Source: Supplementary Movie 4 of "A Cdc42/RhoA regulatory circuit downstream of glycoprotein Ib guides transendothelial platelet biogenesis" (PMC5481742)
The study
Megakaryocytes are large bone marrow cells that make platelets by extending protrusions (proplatelets) into marrow blood vessels (sinusoids). The authors use mice lacking small GTPases or functional GPIb, a platelet receptor, and test how megakaryocyte position and platelet release are controlled.

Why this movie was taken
It is one of several intravital two-photon movies of skull bone marrow in anaesthetised mice lacking RhoA in megakaryocytes and platelets (RhoA fl/fl Pf4-cre), for comparison with wild type. It is the second of two movies on the same topic. Megakaryocytes and platelets are labelled with injected anti-GPIX Alexa Fluor 488 (presumably green); vessels are labelled with injected 2 MDa tetramethylrhodamine dextran (presumably red). Single panel. The printed clock runs from 00:00 to 52:10 min (read as min:s). The length of the scale bar is not stated for the movie (50 µm in the related figure panels). The movie number comes from the caption and file order; the frames carry no genotype label.

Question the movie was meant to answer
Where are RhoA-deficient megakaryocytes relative to the marrow vessels, and how do they behave over time?

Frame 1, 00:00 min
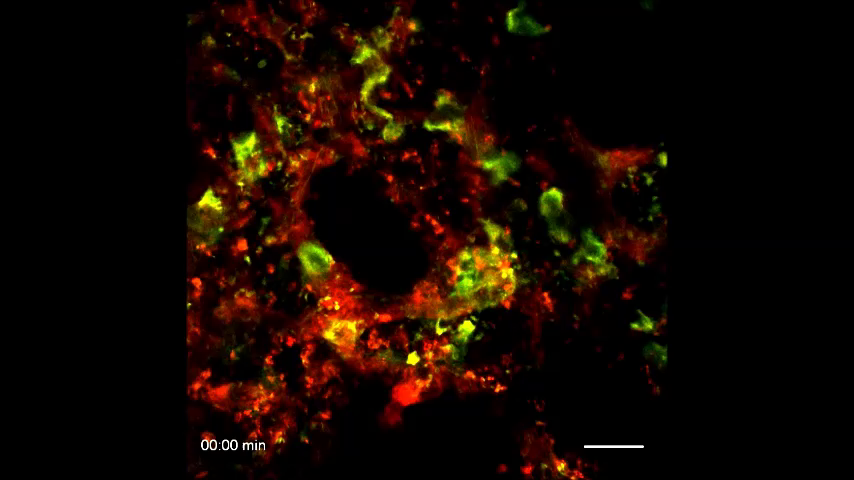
Megakaryocytes in skull marrow normally sit against the sinusoids, thin-walled venous vessels, and push proplatelets through the endothelium into flowing blood, where shear helps release platelets, while the cell body stays outside. From other work, RhoA drives actomyosin contractility through ROCK and myosin II, and GPIb signalling and Cdc42 help orient the cell toward the vessel. This mouse lacks RhoA in the megakaryocyte lineage, so the movie probes whether the cell body still stops at the vessel wall.

At the start, GPIX antibody marks many large megakaryocytes, several with a bright rim and dimmer centre, as expected for a surface receptor. Many lie against dextran-filled sinusoids, including a rounded cell where the vessel skirts a large unlabelled space, probably bone or unperfused marrow. Even an isolated megakaryocyte far from any vessel gives a proportional signal in the dextran channel, probably spillover, so weak overlap says little. In the sinusoid below and beside the space, however, dextran clearly exceeds that level over cell-sized GPIX-positive areas, so some megakaryocytes may already be partly or wholly inside the lumen; a cell above or below the vessel could look similar in one optical plane. Elsewhere, a long, winding GPIX-positive process ends near a rounded body, resembling a proplatelet or a deformed megakaryocyte. Dextran also forms scattered puncta, probably tracer taken up by macrophages or endothelium. Movement cannot be judged yet.

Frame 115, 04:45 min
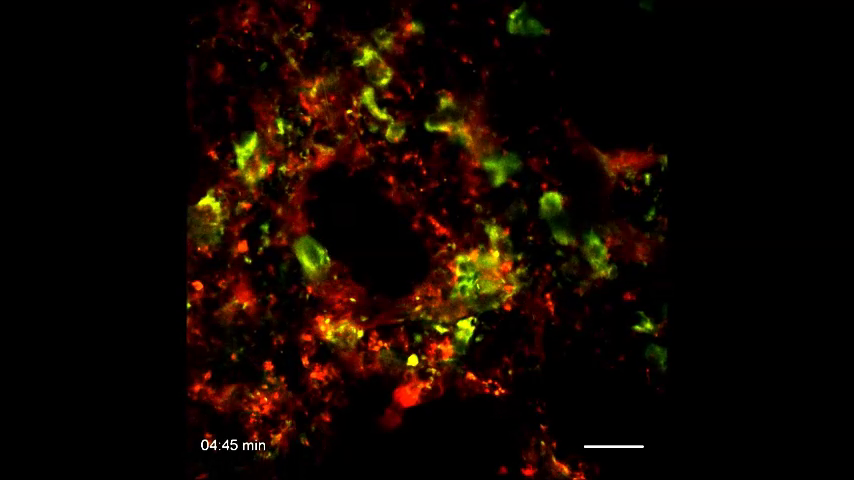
Most RhoA-deficient megakaryocyte bodies hold their positions over these five minutes, including the rounded cell beside the unlabelled space and the large GPIX-positive mass across it. The clearest change is in the winding process: its connection to the upper body thins and disappears by about 02:20, leaving a rounded, bright-rimmed cell above and a thick, curved segment that shortens, then extends again near the lower round body. This may be a proplatelet or cell fragment separating, but the link could also have bent out of the optical plane, so release is unproven.

In the sinusoid below the space, small GPIX-positive rods and streaks appear in new places from one moment to the next, most likely circulating platelets, so blood is still moving. A rimmed, megakaryocyte-sized body stays there among them, compatible with a cell lodged in or pressed into the lumen. Dextran there brightens, then fades, probably through changing perfusion or focus; this does not show the vessel closing.

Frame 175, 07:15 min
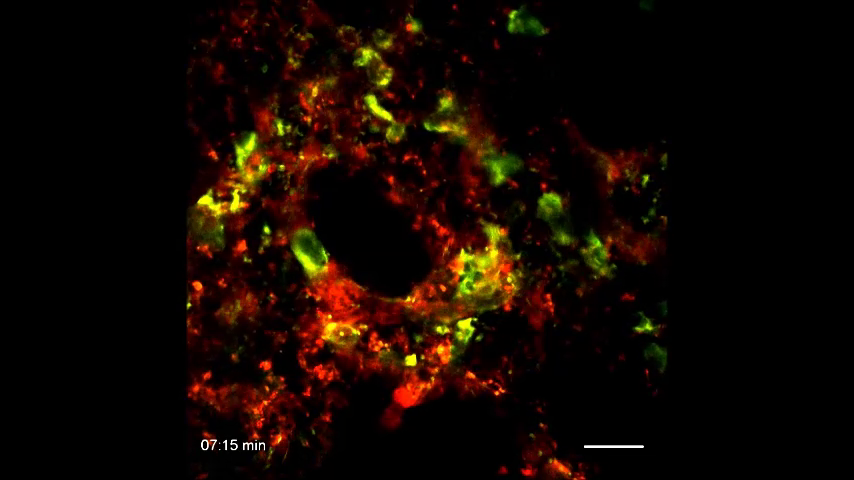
A large GPIX-positive structure appears beside the megakaryocyte at the outer margin of the marrow, the fastest change in this interval. It is still absent at about 06:35, lies next to that cell's bright cap at 06:45, and is narrower but still present at 07:15. Blood flow may have pulled out a protrusion or brought in a proplatelet-like fragment that lodged there; movement into the optical plane is also possible. Arrival within about ten seconds is far too fast for microtubule-driven elongation.

The curved segment bends, nearly regains contact with the upper body around 06:00, then straightens while staying near the lower round body. This weakens the case for release: the segment is probably tethered and flexing in flow.

The rounded megakaryocyte slowly lengthens: its end away from the lodged body creeps back along the vessel by roughly 5 to 10 µm (if the bar is 50 µm) while the opposite end stays put. It may be spreading along the wall or tilting into the plane. Other megakaryocyte bodies hold position, including the rimmed one in the sinusoid below the space. GPIX-positive streaks pass around it, and dextran brightens again by 07:15, so this vessel remains perfused and its earlier dimming was not lasting closure.

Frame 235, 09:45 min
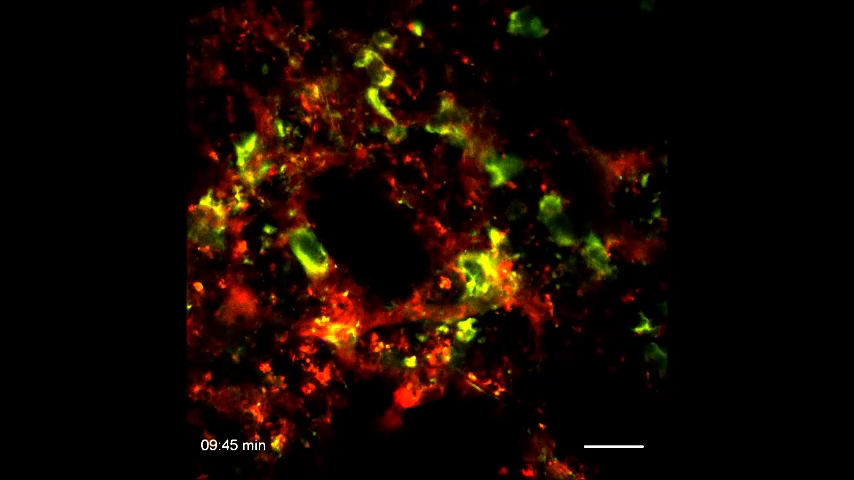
The megakaryocyte-sized body in the sinusoid below the unlabelled space loses its clear rim by about 08:05. A patchy GPIX-positive cluster occupies the site at 08:30, while small rods and dots scatter through the adjoining dextran until about 09:20, then become sparse. The body may have fragmented or been pushed by flow, but platelets sweeping past as it left the focal plane would look the same. My earlier reading of a stably lodged cell is therefore weaker. The dots are probably platelets, crisp enough to suggest slow or uneven flow, and the dextran channel leading toward the large GPIX-positive mass looks narrower, through changed filling or focus.

The rounded megakaryocyte finishes lengthening by about 08:00 and shows a bright GPIX-rich cap at the end facing the dextran, perhaps membrane gathering there or that end tilting into the plane.

The curved segment again meets the upper megakaryocyte by 09:45 while its thin tail reaches the lower body, further favouring a tethered process over release. At the outer margin, the recently arrived structure draws out by 08:30 into a strand reaching the neighbouring megakaryocyte, then thins to a beaded line by 09:45, as expected if flow stretches a soft, anchored piece. Most other megakaryocyte bodies hold position.

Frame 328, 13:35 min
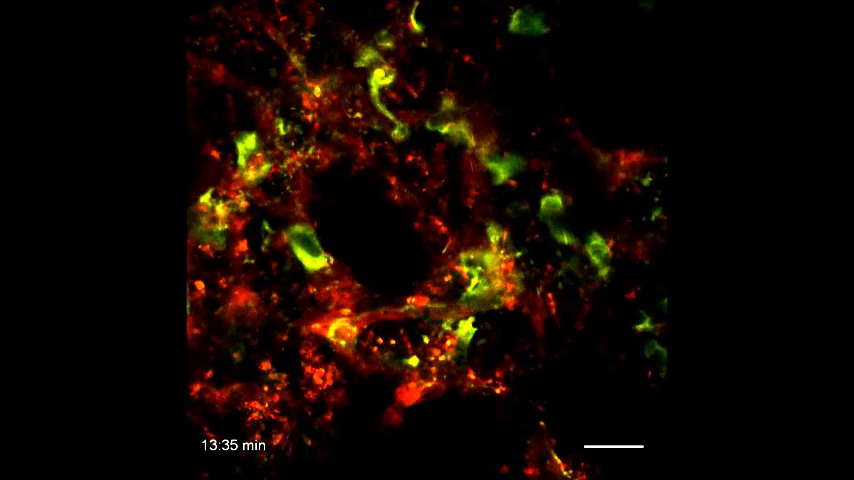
The rimmed GPIX-positive body in the sinusoid below the unlabelled space is outlined again at 11:00, hidden among bright granules around 11:35 to 12:20, and reappears as a compact ring surrounded by dextran at 13:35. This weakens my suggestion that it had fragmented: probably one cell or large fragment remains lodged while platelets collect around it and wash away, although a new arrival is possible. Streaks in the adjoining channel, clearest at 11:00, show that blood still passes.

The curved process remodels more gradually. Its thick segment draws out into a slender shaft reaching the lower round body, with a rounded swelling against the upper megakaryocyte by 13:35. That shape resembles a proplatelet, in which microtubule sliding typically drives elongation, but flow could also stretch it. Nearby, a compact GPIX-positive body lengthens from about 11:35 into a thin process leaving the field, by growth or flow-driven stretching. Most large megakaryocyte bodies stay put, so the activity lies mainly in processes and vessel contents.

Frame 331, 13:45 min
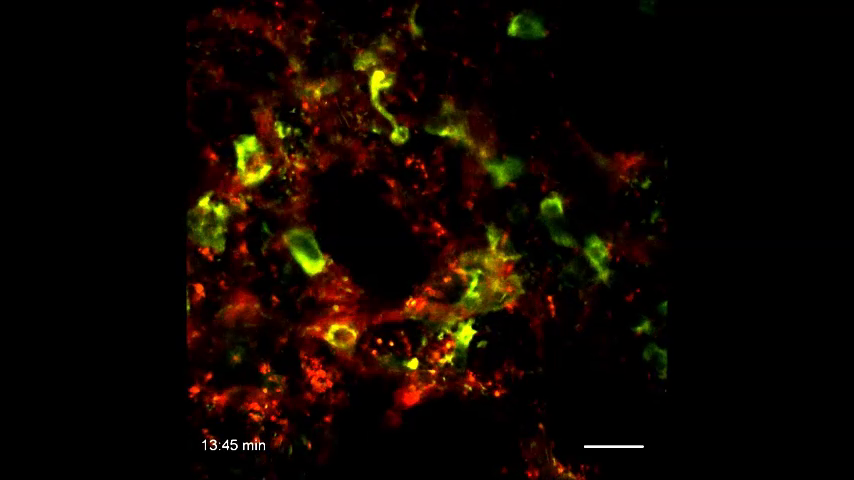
The RhoA-deficient megakaryocytes probably did not reorganise in these ten seconds. Well-separated cells change in sharpness together, including both at the marrow edge nearest the rounded cell, while the bodies keep their places. A small shift in focal depth explains this better than simultaneous remodelling.

The new plane does clarify some anatomy. The body in the sinusoid below the unlabelled space now has a thin, nearly complete GPIX-positive rim around a centre that largely excludes dextran, with tracer beside it. That fits an intact cell or large fragment, further weakening fragmentation, though one plane cannot separate a luminal body from one indenting the wall. One of the marrow-edge megakaryocytes curves around a dextran-containing pocket, perhaps embracing a vessel branch or overlapping one in depth.

The curved process remains a continuous shaft from its swelling to the lower round body, now sharply rimmed, which again favours tethering over release. Fine streaks near the upper vessels suggest continuing flow.

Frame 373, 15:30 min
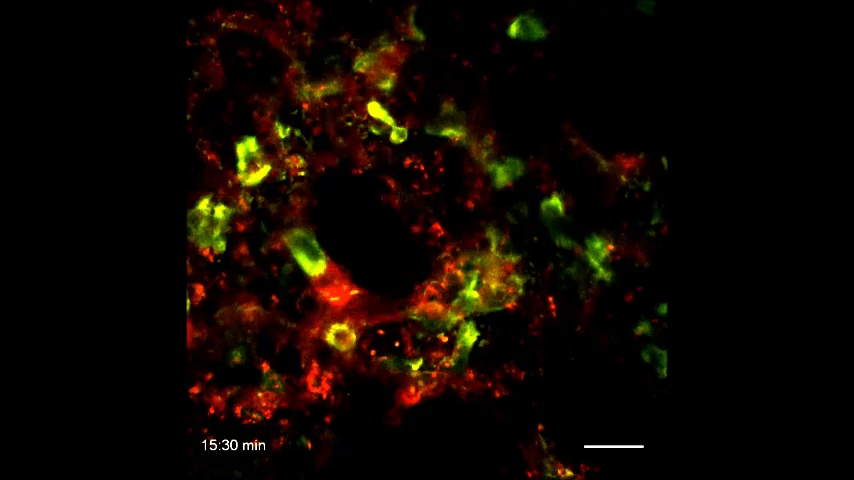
The slender GPIX-positive process recoils toward the lower round body. Its swelling leaves the upper megakaryocyte by about 14:35, fine looping strands appear beside it until about 14:50, and by 15:30 the shaft has become a short club still joined to the lower body. The lower body is therefore the lasting anchor, and the upper contact seems temporary. Elastic recoil after losing that contact or a change in flow could explain the shortening. Active microtubule-based retraction is also possible, as is tilting out of the plane, but nothing shows release.

Blood contents shift around the stable rimmed body. Dextran brightens between it and the rounded megakaryocyte by 15:15, with short GPIX-positive streaks, probably platelets, inside it by 15:30, so fresh plasma still reaches this sinusoid. Beside the large GPIX-positive mass, a thin thread appears around 14:20, is clearest at 14:50, then fades, either a brief proplatelet-like strand or platelets passing along the wall. Most megakaryocyte bodies hold their places.

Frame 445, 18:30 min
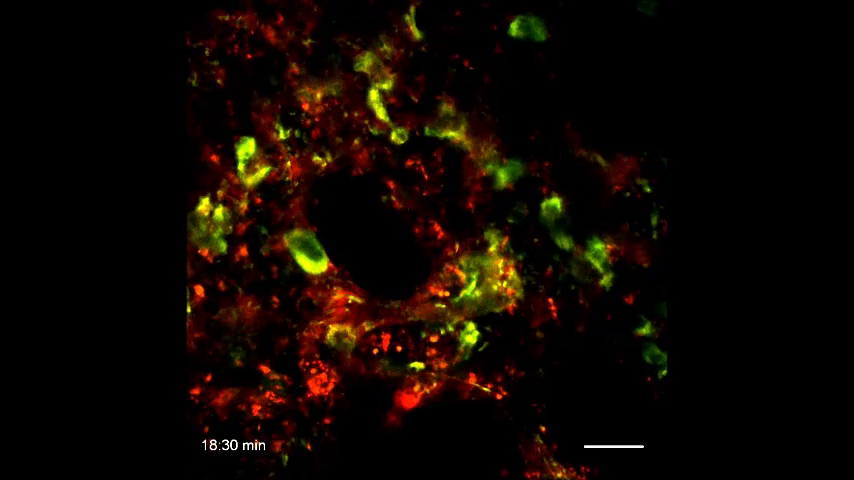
Blood flow continues around the lodged megakaryocyte-sized body while a separate, dextran-laden cell appears to crawl through the marrow. From about 16:30 that clumped cell moves from the sinusoid edge into the island enclosed by the vessels, and by 18:30 it lies among tracer spots that have stayed put, so tissue drift does not explain its path. Its dextran without clear GPIX suggests a phagocyte, probably a macrophage or neutrophil, rather than a megakaryocyte.

The dense dextran pool beside the rounded megakaryocyte thins after 16:30 into streaks aligned with the channel, consistent with moving blood cells and platelets. The lodged body loses its sharp rim but stays in place; a slight tilt or adhering platelets could blur it.

The club-shaped process gradually lengthens and touches the upper megakaryocyte again by 18:30, still anchored below. Its recoil was therefore reversible, favouring flexing or cycles of extension over release. A thin GPIX-positive thread along the lower vessel at 18:30 may be a proplatelet or a line of passing platelets.

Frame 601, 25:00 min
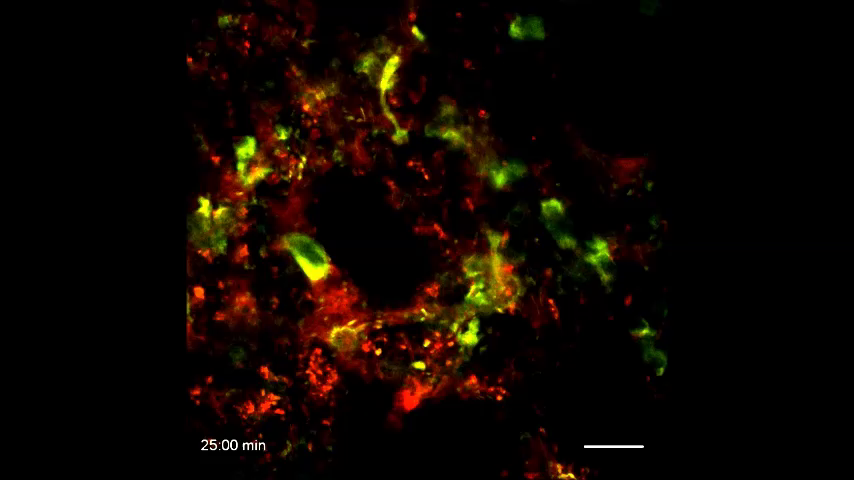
The tethered process extends again and redistributes its contents along its length. After 18:30 its thick segment draws into a swelling on a thin shaft by 21:45. The shaft kinks around 23:50, and by 25:00 the swelling has become a rod reaching past the upper megakaryocyte's near edge, still joined to the lower round body. A bulky leading end on a narrow shaft fits a proplatelet, in which microtubule sliding typically drives elongation, but flow could also stretch it. No piece is seen detaching.

Around 19:20 a curved GPIX-positive filament roughly 40 µm long (if the bar is 50 µm) lies across the sinusoid between the rounded megakaryocyte and the lodged body, while a second strand runs from the lodged body toward the large mass. The filament is gone within about ten seconds and the strand breaks up within half a minute, so blood probably carried them: long proplatelet fragments or strings of platelets, with no parent cell identified.

The lodged body keeps its place, its rim clearer again by 25:00, while streaks and dots, probably platelets, keep changing in the sinusoid above it. This vessel therefore remains perfused. The rounded megakaryocyte's GPIX-rich end tapers modestly toward that blood, perhaps an early protrusion or a slight tilt. The thread along the lower vessel is gone, so it was probably passing platelets or a focus change. Most other megakaryocyte bodies remain stationary.

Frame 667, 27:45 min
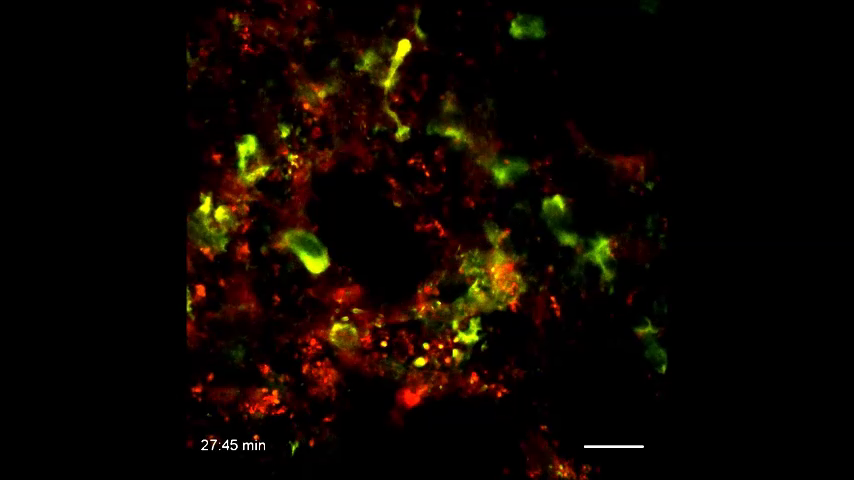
The tethered process lengthens again and takes on a more proplatelet-like form. Its blunt rod advances past the upper megakaryocyte and, mainly after 26:50, becomes a bulb-tipped, tapering segment, with a thin shaft still running to the lower round body. If the scale bar is 50 µm, the tip moves roughly 5 µm/min, whereas proplatelets in culture typically elongate at about 1 µm/min. Flow-driven stretching, or unbending into the plane, therefore probably contributes alongside any microtubule sliding. Nothing detaches. Nearby, a second compact GPIX-positive body draws out into a thinner strand.

GPIX-positive streaks cluster beside the lodged body around 25:50 to 26:20 and later change position while its rim clears, suggesting that passing or briefly adhering platelets obscured it. Dextran around it fades by 27:45, but the moving streaks argue against full stasis. The rounded megakaryocyte's tapered end becomes blunt again, so my suggestion of an early protrusion there now looks unlikely. Most other megakaryocyte bodies stay put.

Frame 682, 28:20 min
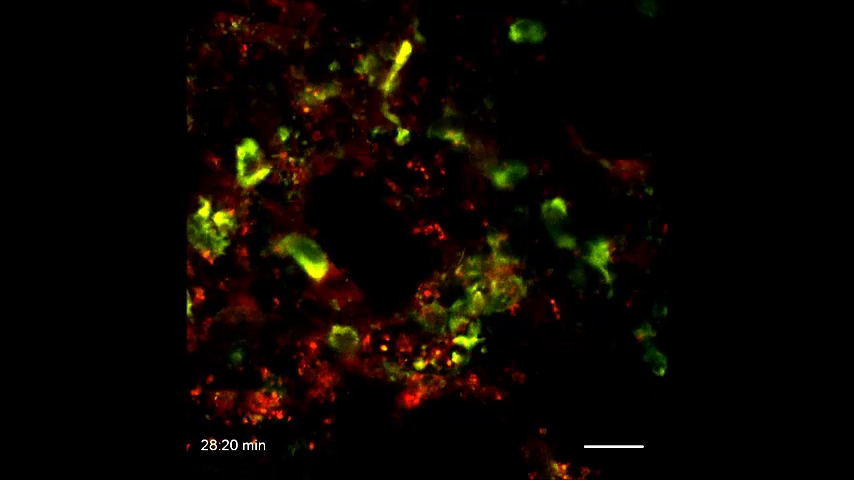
Blood flow dominates these 35 seconds, while most RhoA-deficient megakaryocyte bodies stay put. By 27:50 dextran fills the channel beside the rounded megakaryocyte's GPIX-rich end, and small GPIX-positive dots, probably platelets, change position within it. This supports continuing perfusion after the earlier dimming. At 28:00 a thin GPIX-positive thread lies along the channel between the lodged body and the large mass, but it is gone by 28:05. That is too brief for growth and withdrawal by microtubule sliding; passing platelets or a flow-carried proplatelet fragment are more likely, with no visible parent cell.

The large mass resolves at 28:20 into several rounded, GPIX-outlined profiles, with less dextran over it. Since other cells change in sharpness too, a small focal shift probably exposes clustered megakaryocytes or lobes of one cell, rather than sudden division or fragmentation.

The tethered process stops advancing: its bulb becomes more rod-like, but its kinked shaft still reaches the lower body. Fast elongation has paused without release.

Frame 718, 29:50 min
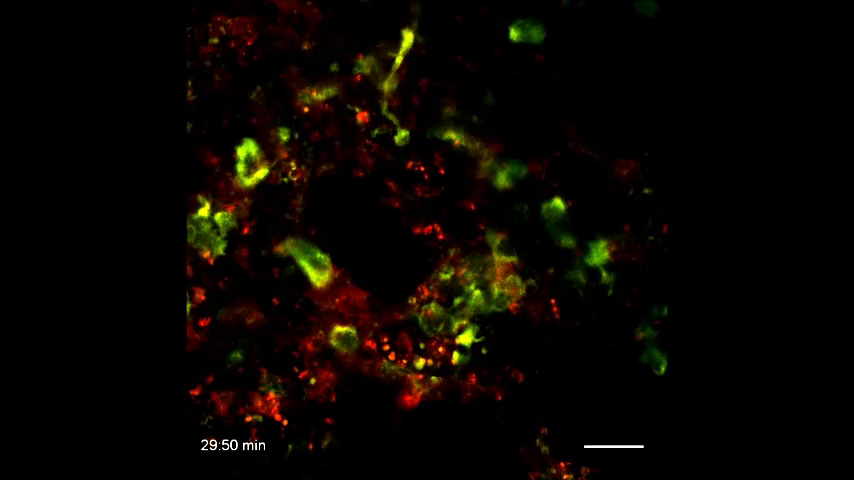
The tethered process resumes elongating, so the earlier pause was brief. Its leading end advances steadily rather than in one jump while its middle thins, leaving an elongated swelling on a tapered shaft still joined to the lower round body. If the bar is 50 µm, the tip covers roughly 9 µm in 90 seconds. That again seems fast for microtubule sliding alone, so flow probably helps pull material along a proplatelet-like extension; unbending into the plane could add to it. No piece separates.

The rounded megakaryocyte begins to creep along the sinusoid toward the lodged body. Both its ends move the same way by about 3 to 4 µm while neighbouring tissue stays still, and its GPIX-rich front cap becomes less bright. Slow sliding in the lumen would explain this, though crawling is possible. Small GPIX-positive dots and short streaks, probably platelets, keep changing position in the dextran ahead of it, so the sinusoid remains perfused, and the lodged, rimmed body holds its place.

A compact dextran-rich body appears near the upper megakaryocyte by 29:35 and persists at 29:50. Without clear GPIX, it is more likely a tracer-loaded phagocyte entering the area or focal plane than a megakaryocyte fragment.

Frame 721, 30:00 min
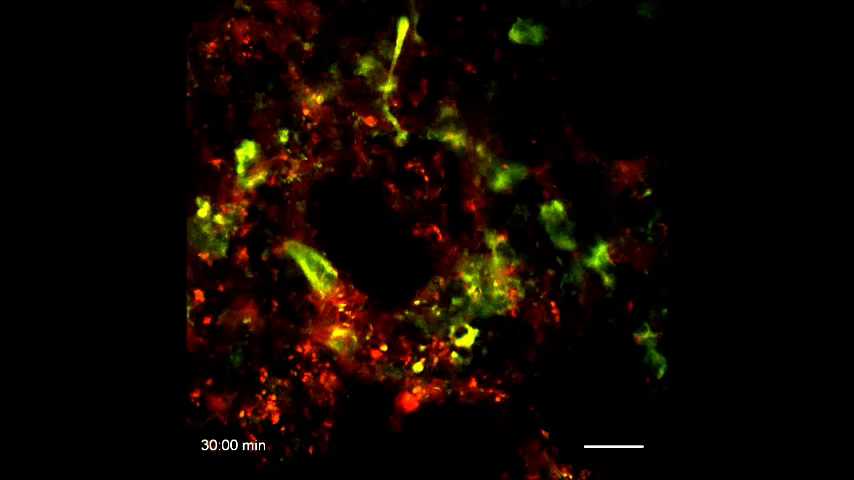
The RhoA-deficient megakaryocytes probably did not remodel broadly in these ten seconds. Widely separated cells change outline together and more dextran appears across the marrow, so the focal plane has most likely shifted. The large GPIX-positive mass loses its separate rounded profiles, which supports reading them as a depth-dependent view of clustered cells or lobes rather than division or fragmentation.

The lodged body remains in the sinusoid, but its rim is incomplete and overlaps more dextran, as expected if the plane now cuts nearer its edge. Short GPIX-positive streaks between it and the rounded megakaryocyte, probably platelets, show that blood is still moving there.

Below the mass, a compact GPIX-bright body now encircles a round unlabelled space, perhaps its nucleus or an enclosed neighbour. The tethered process ends in a smoother bulb about 12 µm farther out (if the bar is 50 µm), with a swelling along its thin, kinked shaft. That step is far too large for ten seconds of growth, so the new plane probably reveals more of a tip that already lay there. The beaded form resembles a proplatelet, still joined to the lower body.

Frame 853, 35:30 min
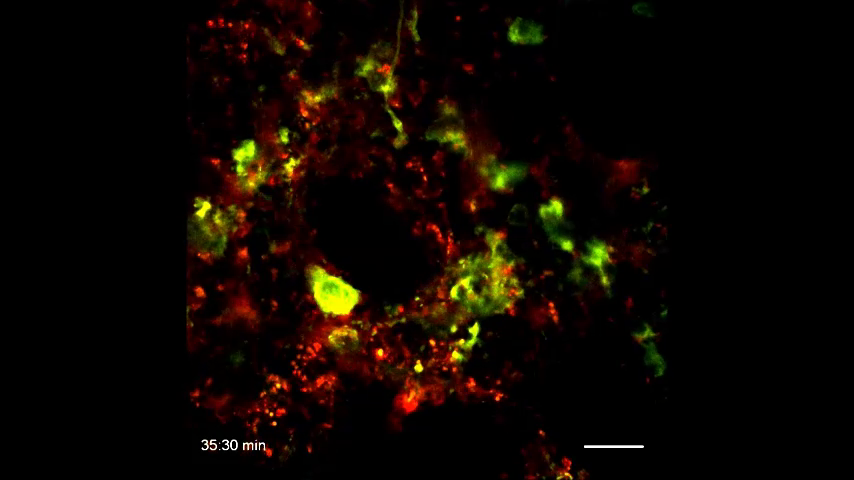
The rounded RhoA-deficient megakaryocyte now moves as a whole cell along the sinusoid beside the unlabelled space. Its broad front advances by roughly 25 µm and its tapered rear by about 30 µm (if the bar is 50 µm), quickly until about 32:20, with a pause of about a minute, then more slowly, while neighbouring cells stay put. It also becomes shorter, rounder and brighter for GPIX, perhaps by compacting or moving further into the plane. Passive sliding in flow, as expected for a cell inside the lumen, seems likelier than crawling, although one plane cannot prove it is intraluminal. Dextran ahead of it brightens until 32:45, then fades as it advances, perhaps because it partly plugs the channel.

The lodged body remains downstream. The tethered process carries its bulb out of view, leaving a drawn-out thread still joined to the lower body, so elongation continues but release cannot be judged. The GPIX-bright ring below the large mass collapses into an irregular strip, making a stable enclosed nucleus less likely.

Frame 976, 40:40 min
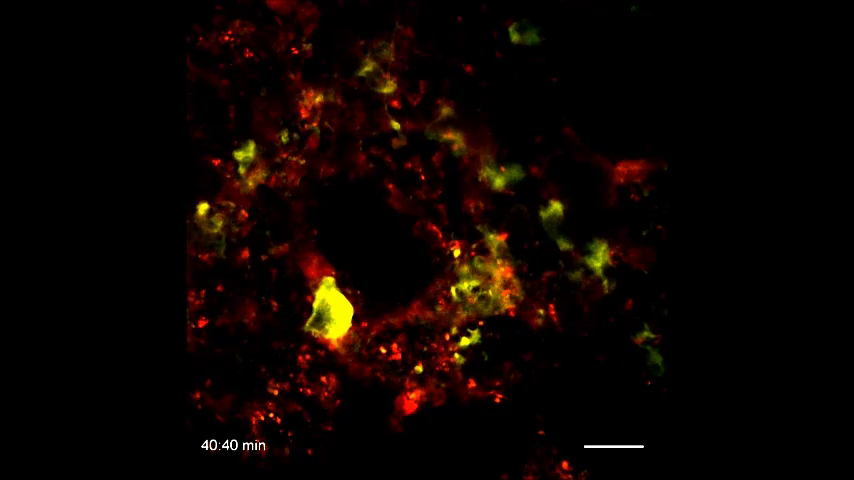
The rounded RhoA-deficient megakaryocyte keeps moving along the sinusoid, now deforming as it goes. Its front advances about 18 µm (if the bar is 50 µm), mostly before 38:10, while its tapered rear moves about half as far, so the cell stretches and then slows. It runs into the lodged body at about 37:20 to 38:10. That body is not lost: its rim blurs, and it appears as a dim round profile pressed against the front, displaced by nearly 10 µm farther along the vessel. Flow pushing one cell into another in a tight lumen would explain this, though active crawling remains possible.

Dextran brightens behind the rear by about 39:10 and is still there at 40:40, consistent with plasma backing up behind a partial plug. Dextran also fills the channel toward the large mass, so blockage is incomplete. GPIX vanishes from the larger part of the cell, with a straight boundary, from about 39:10 until 40:30, while its shape persists in the dextran channel; this is detector overload by the very bright cell, not splitting.

Short streaks and dots, probably platelets, keep changing near the outer megakaryocytes. By 40:40 every GPIX-positive cell has dimmed by about a third at once while dextran has not, as expected from lowered detector sensitivity, so this says nothing about the cells. The tethered thread was still visible just before that change, so its fading does not show release.

